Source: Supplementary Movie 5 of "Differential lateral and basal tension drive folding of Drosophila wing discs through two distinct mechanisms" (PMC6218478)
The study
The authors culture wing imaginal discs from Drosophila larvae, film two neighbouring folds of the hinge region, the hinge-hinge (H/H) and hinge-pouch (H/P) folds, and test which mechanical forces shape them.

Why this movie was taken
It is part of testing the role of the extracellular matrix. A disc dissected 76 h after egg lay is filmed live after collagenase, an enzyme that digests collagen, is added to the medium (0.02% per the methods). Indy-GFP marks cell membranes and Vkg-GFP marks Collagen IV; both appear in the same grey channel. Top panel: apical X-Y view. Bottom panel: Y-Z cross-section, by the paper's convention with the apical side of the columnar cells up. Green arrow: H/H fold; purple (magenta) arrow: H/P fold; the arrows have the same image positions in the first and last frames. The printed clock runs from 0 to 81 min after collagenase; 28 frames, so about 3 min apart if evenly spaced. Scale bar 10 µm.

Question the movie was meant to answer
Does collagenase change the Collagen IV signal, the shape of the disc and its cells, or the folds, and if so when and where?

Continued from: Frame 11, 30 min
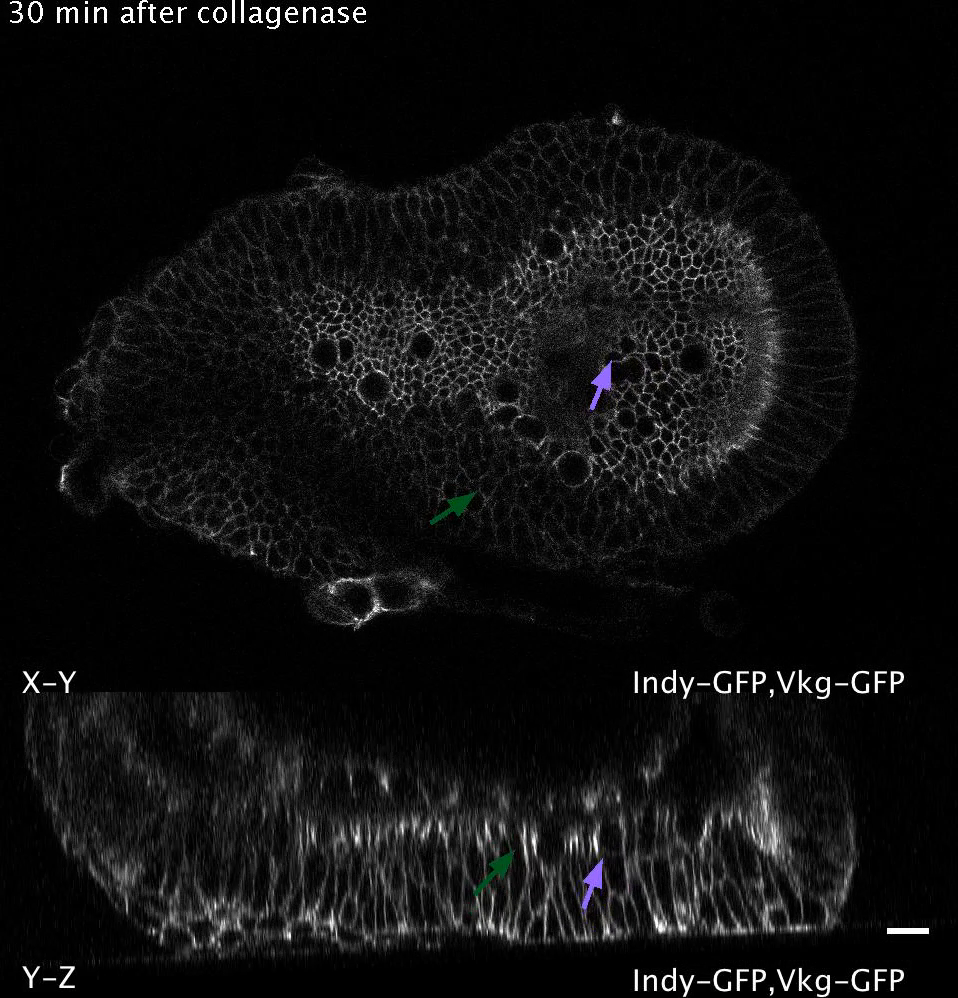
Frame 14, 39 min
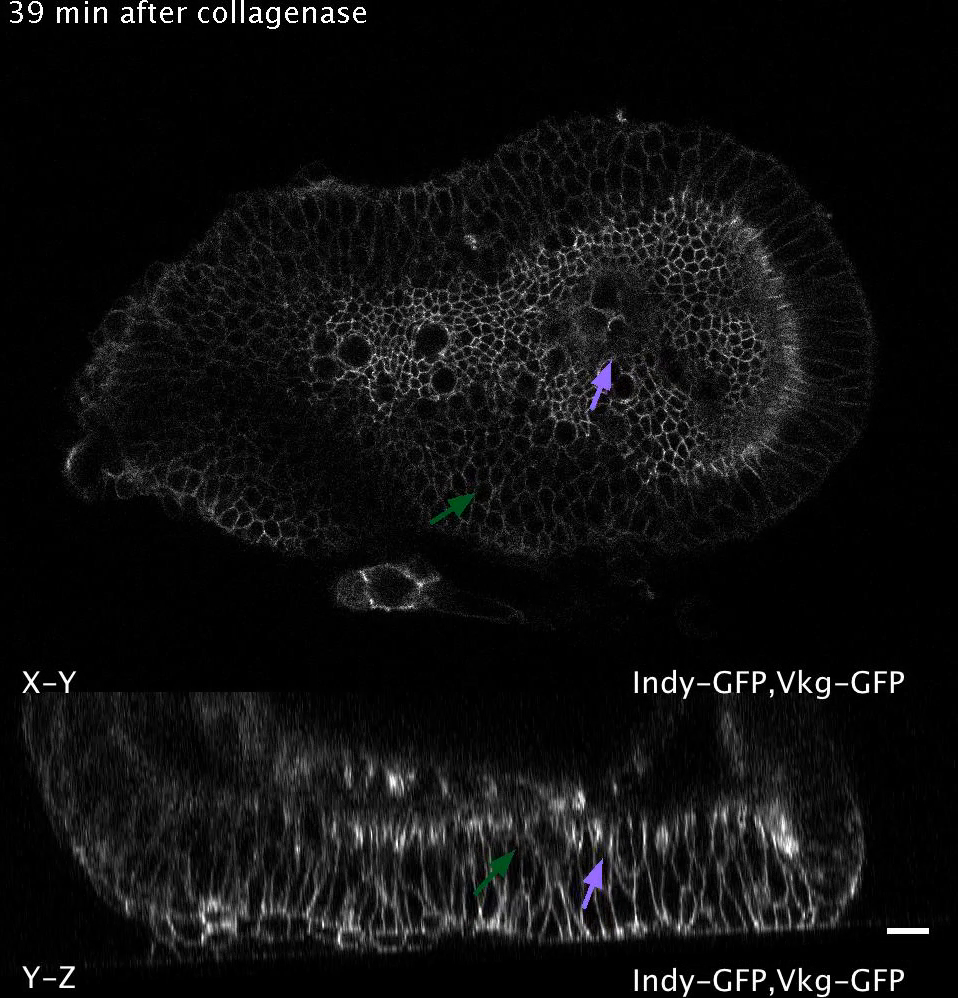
With the visible Collagen IV gone, the disc is settling into a flatter, more even sheet rather than folding. The H/H trough seen at 30 min is first occupied by a large rounded cell, then shrinks and mostly levels out, leaving at most a slight dip. As it closes, its hazy remnant is carried about 9 µm farther toward the pouch, so by 39 min it lies around the fixed H/P arrow and should not be mistaken for an H/P fold. H/P itself remains shallow, and a notch in the pouch surface also fills in. These dips probably reflected rounded cells and uneven relaxation at least partly, not stable folds. The columnar cells lose little further height, so most of the fast response seems over; the disc shifts sideways while lengthening only slightly at the pouch end.

Toward the notum and proximal hinge, the basal surface becomes scalloped, with rounded outlines extending farther beneath the hinge. These could be cell bases bulging without a taut matrix, or myoblasts spreading once it is digested.

Several round apical cells disappear while others appear elsewhere. This turnover favours continuing mitosis over lasting, treatment-induced rounding, although movement of the plane could add to it.

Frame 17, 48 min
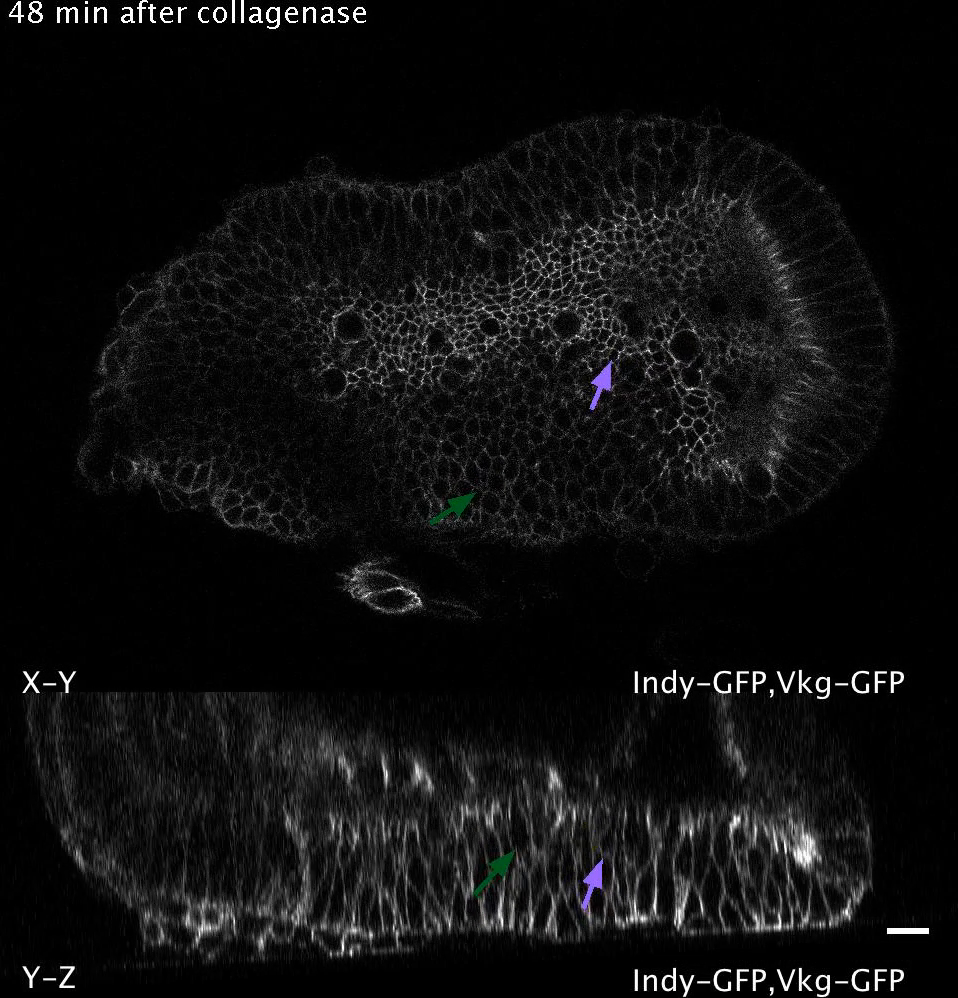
With visible Collagen IV gone, the epithelium holds its height but starts to lift off the substrate at one spot. In cross-section, the columnar cells keep nearly the height they had at 39 min, so the early shortening has essentially stopped. Adhesion and the cells' own cytoskeleton are probably enough to keep them columnar without the matrix. Just distal to the H/P arrow, the basal surface has begun to rise: a small notch is visible by 42 min and reaches about 3 µm by 48 min. Local shortening or detachment could cause it. H/H is now nearly level and H/P shows no apical groove; the whole disc drifts by about 4 µm toward its pouch end, so the fixed arrows no longer mark exactly the same cells.

Apical outlines fill most of the remaining hazy patch near the H/P arrow. This is probably the last of the displaced H/H trough, so the fold there is flattening. Outlines farther distally blur, more likely gentle tilting or levelling than a moving fold.

Thin, round outlines now protrude at several points along the margin. They may be cells or blebs escaping where the matrix once sealed the surface, possibly an early sign of damage. Rounded apical cells keep changing position and number, consistent with continued mitosis.

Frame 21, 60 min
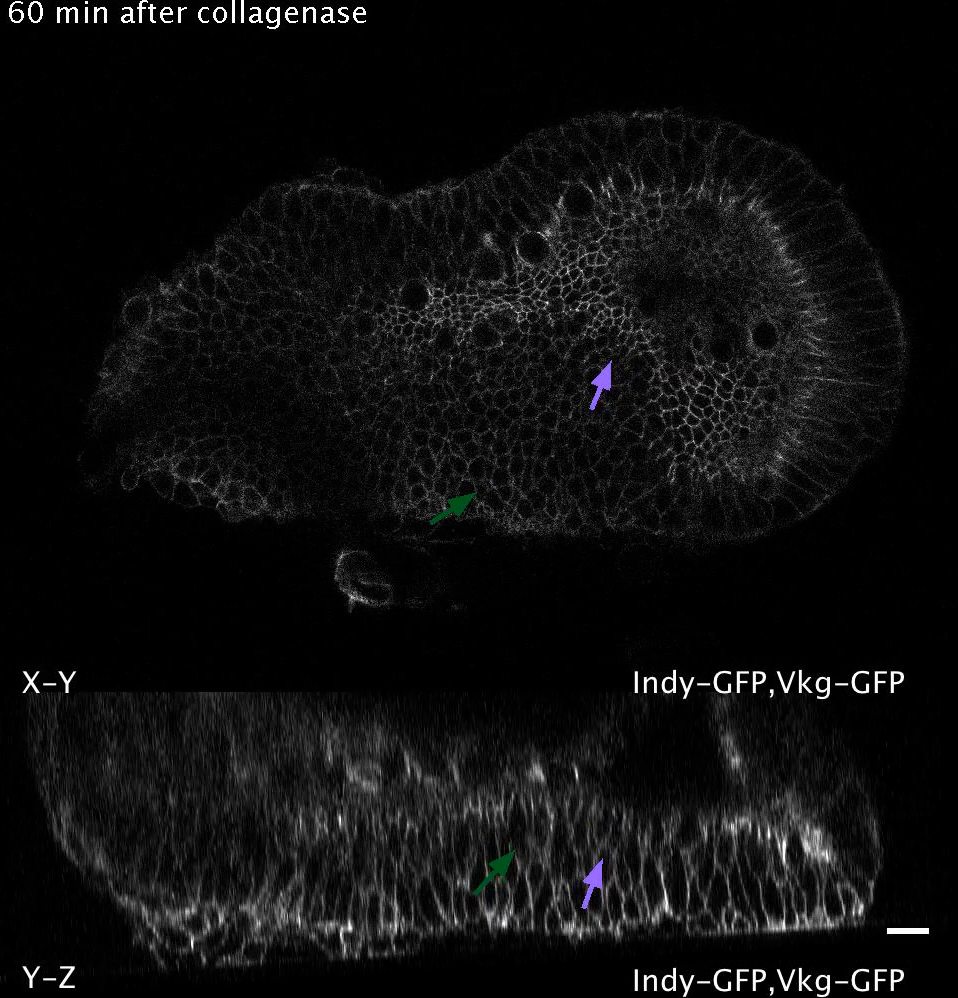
The epithelium keeps relaxing slowly without its matrix, and the pouch now leads. In cross-section, pouch apices settle a little lower over a nearly unchanged base while hinge apices stay level, so pouch cells have probably shortened slightly. In the apical view, cell outlines give way to haze in the central pouch, mainly from 57 min, leaving a ring of apices around a shallow hollow. The plane therefore probably now lies above the pouch floor, though a small tilt could add to this. The pouch margin also spreads slightly outward.

This creates a gentle step between hinge and pouch near H/P, but no narrow apical groove. The small basal notch distal to the H/P arrow persists, still only about 3 µm off the substrate, so it is a lasting feature rather than a passing gap beneath one cell. H/H stays almost level. Lateral contacts evidently still hold the sheet together, and visible Collagen IV does not return.

The margin notch between notum and pouch sharpens, perhaps because the pouch broadens beside it. Rounded apical cells continue to come and go, and the marginal protrusions have not multiplied, so progressive damage is not evident.

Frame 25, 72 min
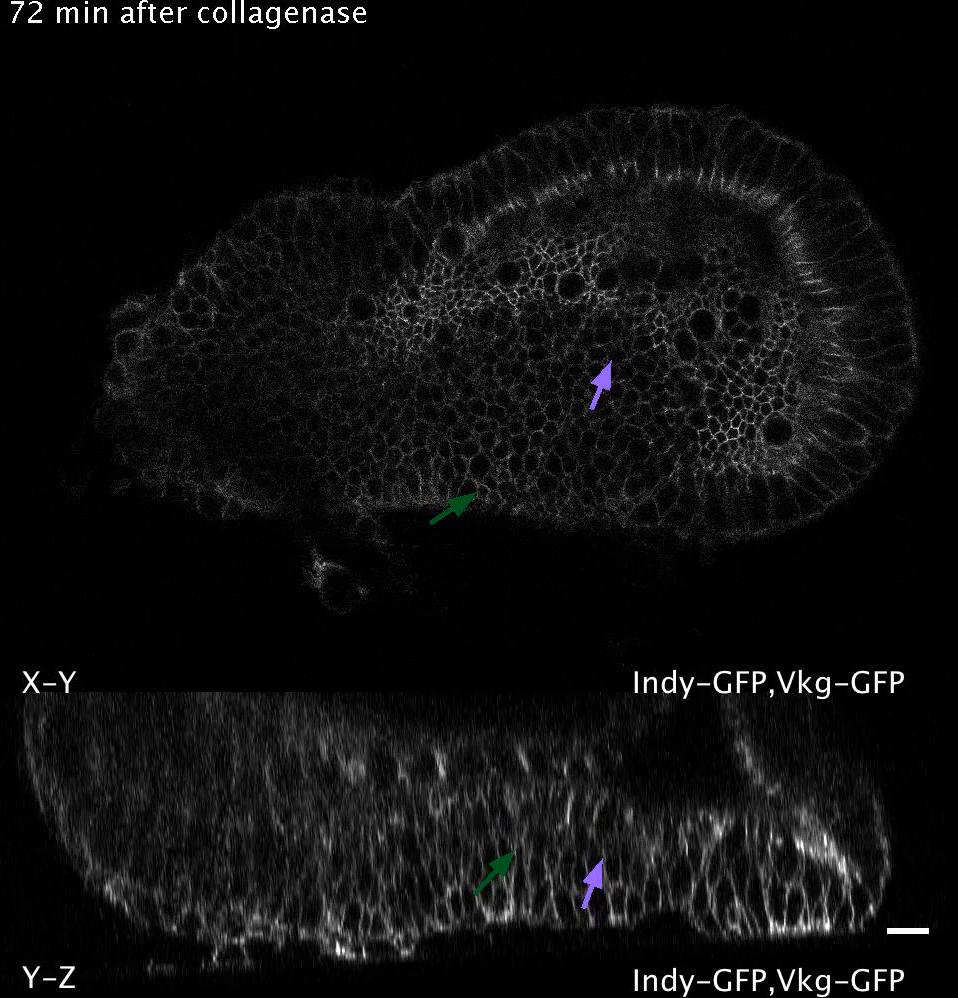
The epithelium is now bending more strongly without visible Collagen IV. Around the H/P boundary, just distal to the fixed arrow, the small basal notch deepens from about 3 µm at 60 min to 4–5 µm at 66 min, then to about 6 µm by 72 min as it widens. Pouch bases splay beside this indentation, while the apical step between hinge and pouch becomes sharper and a small apical dip sits above the indentation at 69 min. Apical and basal surfaces thus lie closer together here than on either side. Cells at the boundary may be shortening through lateral tension, which needs no basal matrix; an early H/P fold is possible, though the apical side is still a step, not a closed groove. H/H shows no groove.

The disc also seems to be rolling: apices return in the central pouch as haze shifts toward the side with the margin notch, and the hinge base lifts more broadly. Rolling or detachment could therefore contribute to the indentation, although the notch was present before this broad lift. The 60 min pouch hollow was probably partly tilt.

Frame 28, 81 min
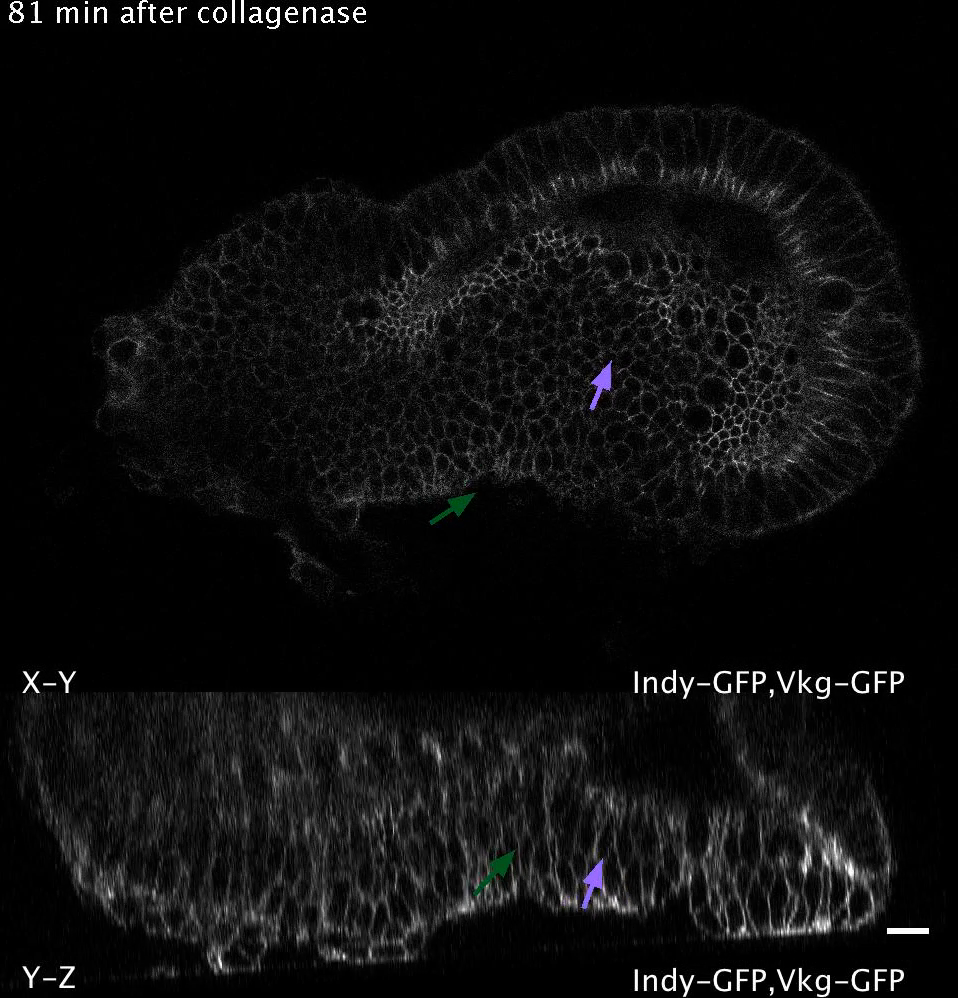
The hinge is now peeling away from the substrate and buckling basally at more than one place. In cross-section the basal surface lifts broadly by 75 min. By 81 min it forms a clear arch near H/H, with cell bases bulging between this and the persistent, narrow indentation distal to the H/P arrow. The lift also explains the new margin concavity near H/H and why the apical view now cuts through more hinge cell bodies, with crowded apices confined to an arc.

This strengthens detachment or rolling over local shortening alone, as the H/H cells remain tall, and the 72 min suggestion of shortening at H/P is less secure. The hinge-pouch step is sharper, but neither site has a closed apical groove. H/P folding is possible, not established.

Rounded cells protrude further beneath the notum and proximal hinge, probably unrestrained bases or loosened myoblasts. Brighter basal segments could be crowded membranes; restored Collagen IV seems unlikely. Losing collagen thus relaxed and curled the disc early, while cell contacts kept the columnar sheet together.

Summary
The larval wing disc is a sheet of tall columnar cells. Collagen IV on the basal side restrains them, while adhesion and the cells' own cytoskeleton hold them together laterally. At 0 min the basal matrix is bright and continuous. H/H is a narrow apical line with a slight dip above a basal arch up to about 14 µm high, and H/P is fainter. By 3–9 min the disc edges curl steeply toward the apical side, the outline contracts and the hinge's basal arch sinks almost to the pouch floor, probably because matrix tension fails first at the exposed margin. The central band thins at 12 min, breaks up at 15 min and is mostly gone by 21 min; the notum's thicker deposit is lost mainly by 24 min. The outline has then shrunk by about a third. Pouch cells shorten modestly but stay columnar. From 21 min the pouch end extends without a gain in outline area. H/H opens from a groove (9 min) into a trough (21 min), then shifts toward the pouch and nearly levels (39–48 min). From about 42 min a small basal notch appears distal to the H/P arrow; it deepens from 66 min, and by 81 min the base also arches near H/H as the hinge lifts off the substrate.

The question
Partly answered. Collagen IV loss is clear: margins fade from 3 min, the centre goes between 12 and 21 min, and the notum by about 24–30 min. Early saturation hides when central digestion began, and Indy-GFP leaves a membrane background. Shape change is also clear: curling and contraction (mainly 3–15 min), modest shortening in the pouch (15–30 min), extension of the pouch end (21–39 min), then drift and late basal lifting. An untreated disc in the study's Movie 1 keeps a nearly constant outline over a similar time, so culture alone is an unlikely cause of the early contraction. Discs treated in other work also curl toward the peripodial side (PMC7480841, PMC9984492). The folds are less certain. H/H does not form a lasting, deep groove and mostly flattens by 48 min. H/P never forms a closed apical groove, and its basal indentation may come from detachment or rolling. With one treated disc, no matched vehicle control and a shifting section, the movie cannot show that collagen loss caused each change.

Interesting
1. The disc contracts and curls within 3–9 min, while much of the central band remains, and the pouch extends after that band is lost. Uneven digestion may briefly unbalance basal tension against apical or peripodial tension. Confidence is moderate; tilting could add to it. Other work disagrees on the opposing force, peripodial pull (PMC7480841) or apical myosin (PMC9984492). Test by cutting Vkg-GFP locally with a laser, and by repeating digestion after removing the peripodial layer or inhibiting myosin.

2. Under the hinge, the basal surface is raised at 0 min but sinks steadily to near the substrate by 9 min, before the band beneath it visibly thins. H/H cells then appear about as tall as their neighbours at 48 min, rather than shorter. Matrix tension may help keep this early fold bent. Confidence is low to moderate, because the curling edges may press the hinge down and the section may not follow the same cells. Test by tracking mosaic-labelled cells in 3D, with vehicle controls.

3. A narrow basal indentation distal to the H/P arrow appears without visible collagen by about 42 min, before the hinge lifts broadly, and deepens at 66–81 min. Lateral tension could produce it, but so could local detachment and later buckling. Confidence is low, because the tissue drifts past the fixed arrows. Test with discs held in place, lateral membrane ablation and acute myosin inhibition.

